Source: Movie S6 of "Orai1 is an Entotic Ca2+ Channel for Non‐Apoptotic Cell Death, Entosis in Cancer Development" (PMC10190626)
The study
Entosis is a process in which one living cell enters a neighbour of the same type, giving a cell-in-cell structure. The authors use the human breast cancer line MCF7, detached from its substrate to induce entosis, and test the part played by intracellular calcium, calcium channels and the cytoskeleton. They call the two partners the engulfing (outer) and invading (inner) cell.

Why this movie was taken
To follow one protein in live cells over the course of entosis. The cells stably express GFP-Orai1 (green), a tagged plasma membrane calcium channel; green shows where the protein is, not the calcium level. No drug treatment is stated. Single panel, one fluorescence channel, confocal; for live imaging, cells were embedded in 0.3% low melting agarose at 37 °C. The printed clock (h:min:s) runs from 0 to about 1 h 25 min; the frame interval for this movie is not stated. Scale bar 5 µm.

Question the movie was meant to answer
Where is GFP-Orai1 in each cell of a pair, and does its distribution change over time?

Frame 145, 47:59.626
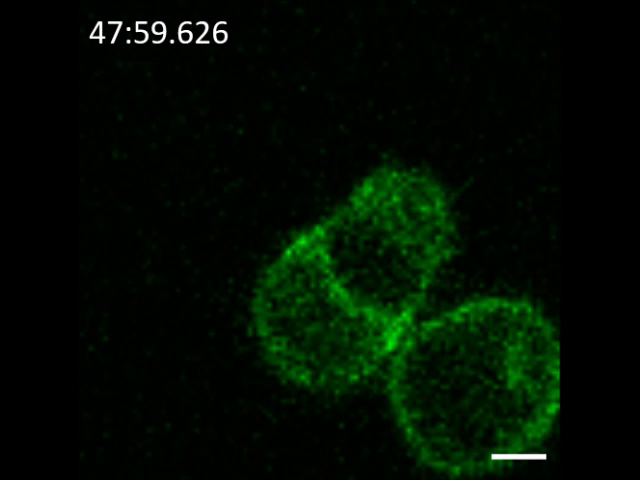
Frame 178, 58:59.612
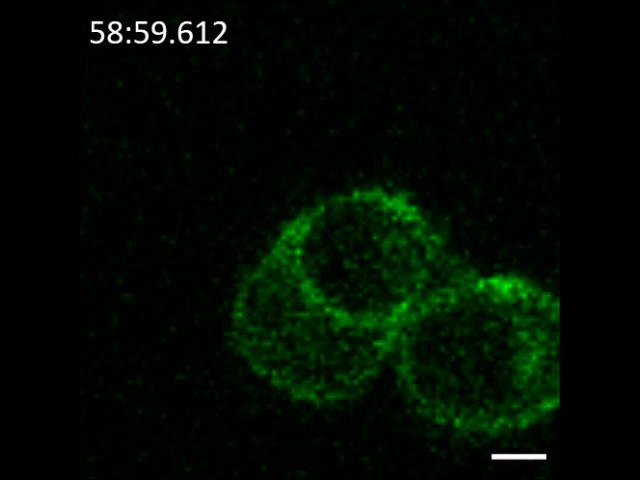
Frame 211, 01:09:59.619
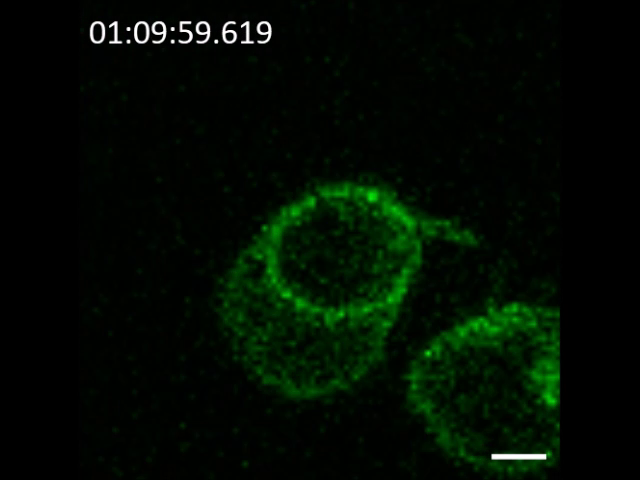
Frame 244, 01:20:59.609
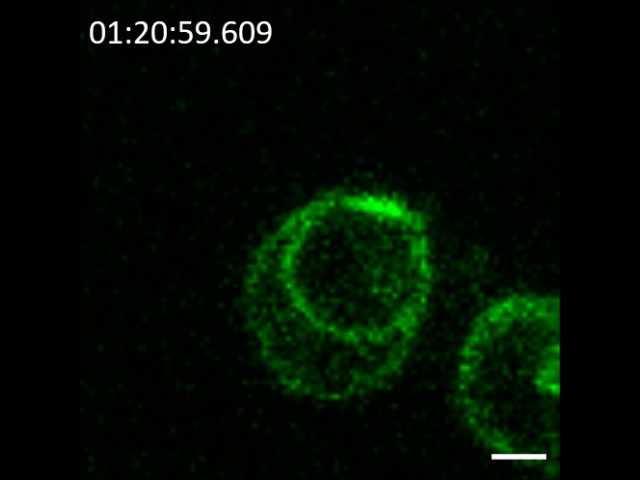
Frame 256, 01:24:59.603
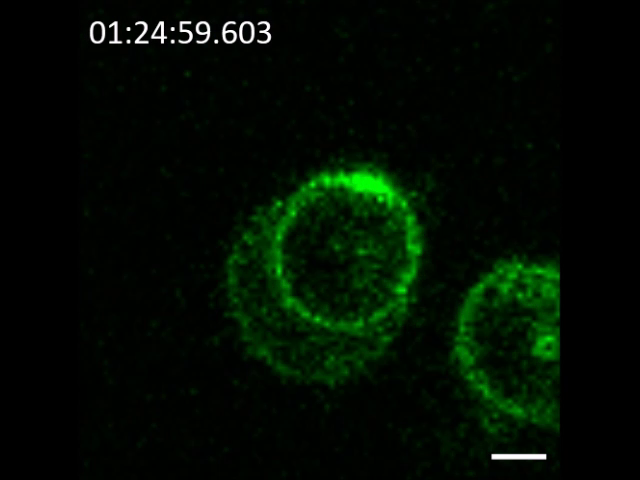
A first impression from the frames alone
Rear GFP-Orai1 arc builds in steps, with its strongest rise after visible advance has largely stopped. Seen: the rear rim brightens from about 70-71 min, jumps at 81 min to a dense arc about 5-6 µm long, then persists and thickens to the end while the front contact stays level. Cytoplasm ahead of the front stays near 6-7 µm after 74 min. The arc outlasts the cap at 33 min, which spread within about a minute or two. Established in other entosis work: actomyosin accumulates at the invader's rear. Inference: the channel may serve a late holding or completion step, or respond to resistance, instead of starting entry. Folded membrane could produce the same order.

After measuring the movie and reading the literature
Calcium channel gathers behind the invading cell late
In one filmed pair, the calcium channel Orai1 gathered on the rear of the invading cell in two equal rises, one while the cell was still sinking in and one after it had stalled in that optical slice; the paper already plots the rear arc itself.

In entosis one living cell burrows into another. In this movie the invader ends with a dense arc of the calcium channel Orai1 on its rear. The first reader proposed that the arc rises most strongly after inward movement has stopped, so the channel may serve a late holding step. What the cause and purpose of the arc are cannot be tested here: this is 1 pair, in one plane, with no membrane dye, calcium signal or block.

The arc is real. I followed the invader's rim each minute from 51 to 85 min. Summed rear signal averaged 138 units at 60-66 min, about 250 at 71-80 and 360 at 81-85. A separate peak measure gave 88, about 150 and 214, and the rear-to-front ratio went from 0.87 to 2.3. Front and flanks fell slightly over the last step, so camera gain is not the cause. Pixels clip from 81 min, so the last rise is a lower limit.

The timing claim is half right. Host cytoplasm ahead of the front shrank by 0.35 µm per minute from 64 to 74 min, then hardly changed (0.04±0.04), so the 81-min rise does follow a near halt in this plane. But the two rises are equal in size by peak, +60 and +61; only the one-minute step is largest late. Half the build-up went with advance. Against a clean halt, the host flank kept thickening and the invader's section grew at 80-85 min, so turning or a plane change could have produced part of the step.

The paper already reports the main result. It states that GFP-Orai1 moves to the invader's distal region late, citing this movie. By eye, Figure 4C is this pair at 45, 65 and 85 min turned a quarter turn. Membrane markers appear in Figures 4D and S7A; Orai1 exceeds both at the rear, though Lyn-Cherry is raised too, so crowded membrane may contribute. Figures S9 and S10 repeat the late rear pattern, in a 3D projection and for the cell's own Orai1. Septin and phosphorylated myosin share the pole.

The holding role remains untested. The authors say late completion does not need calcium, but the figure cited shows one example pair and a drawing, so it weighs against the idea only weakly. The nearest other paper found a rear actin cup and late rear LPAR2.

What is left as new is a two-rise course in 1 of 1 pair. None of the five other movies shows Orai1.

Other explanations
1. Folded or crowded rear membrane: contributes perhaps 35%; main cause 10-15%. For: rear blebs before 50 min, a rear filament retracting at 70-72 min beside the future arc, wider arc band, raised Lyn-Cherry in Fig 4D. Against: Orai1 exceeds both membrane markers in late line scans, in example cells, not this one. Not testable in this movie.
2. Rotation or plane change bringing an existing patch into view, for the 81-min step only: about 30%. For: complete in one frame, the pair shifts several pixels, host outline changes, front falls, diameter later grows. Against: arc angle and diameter unchanged at 80→81, patch persists five frames. Not testable without z.
3. Host lips closing over the rear: 10-15%. For: right-flank signal 123→169 from 60-66 to 76-80 min. Against: arc/front ratio reaches 2.3-2.45, above a doubling; two-colour images place late rear signal in the invader (Fig 4E).
4. Gain, display or focus artefact alone: under 5%; other sectors stay level or fall.

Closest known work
PMC10190626 (source, opened): same arc, same pair; gives stage averages and three time points. Left over: the minute-scale two-rise course in 1 pair.
PMC4091095 (opened at search passages): MCF10A invaders bleb, then build an actin-rich uropod-like cup at the rear; LPAR2 increases at the rear 'during more progressed phase' of invasion, even with latrunculin B. Same late rear polarisation; different protein and cell line.
PMC5624876 (opened at search passages): entosis stages in adherent MCF7 and A431, outer-cell protrusion covering the invader; bears on rival 3, no Orai1 passage seen.
PMC5747518 (abstract opening only): Orai1 signals with pauses in T-cell motility; an analogy, not entosis.

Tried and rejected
Wrap fraction and whole-pair area: spoiled where the neighbour touches (57-63, 65, 73, 81-82 min), discarded. The first, floating-axis gap was noisy; replaced by a fixed axis, which changed my first view: in-plane advance did nearly stop at 74 min. Gain, bleaching and saturation as the cause: rejected. mCherry in Movies 1-3 as a membrane control: not usable, largely internal and stages differ. Movies 4-5 too coarse.

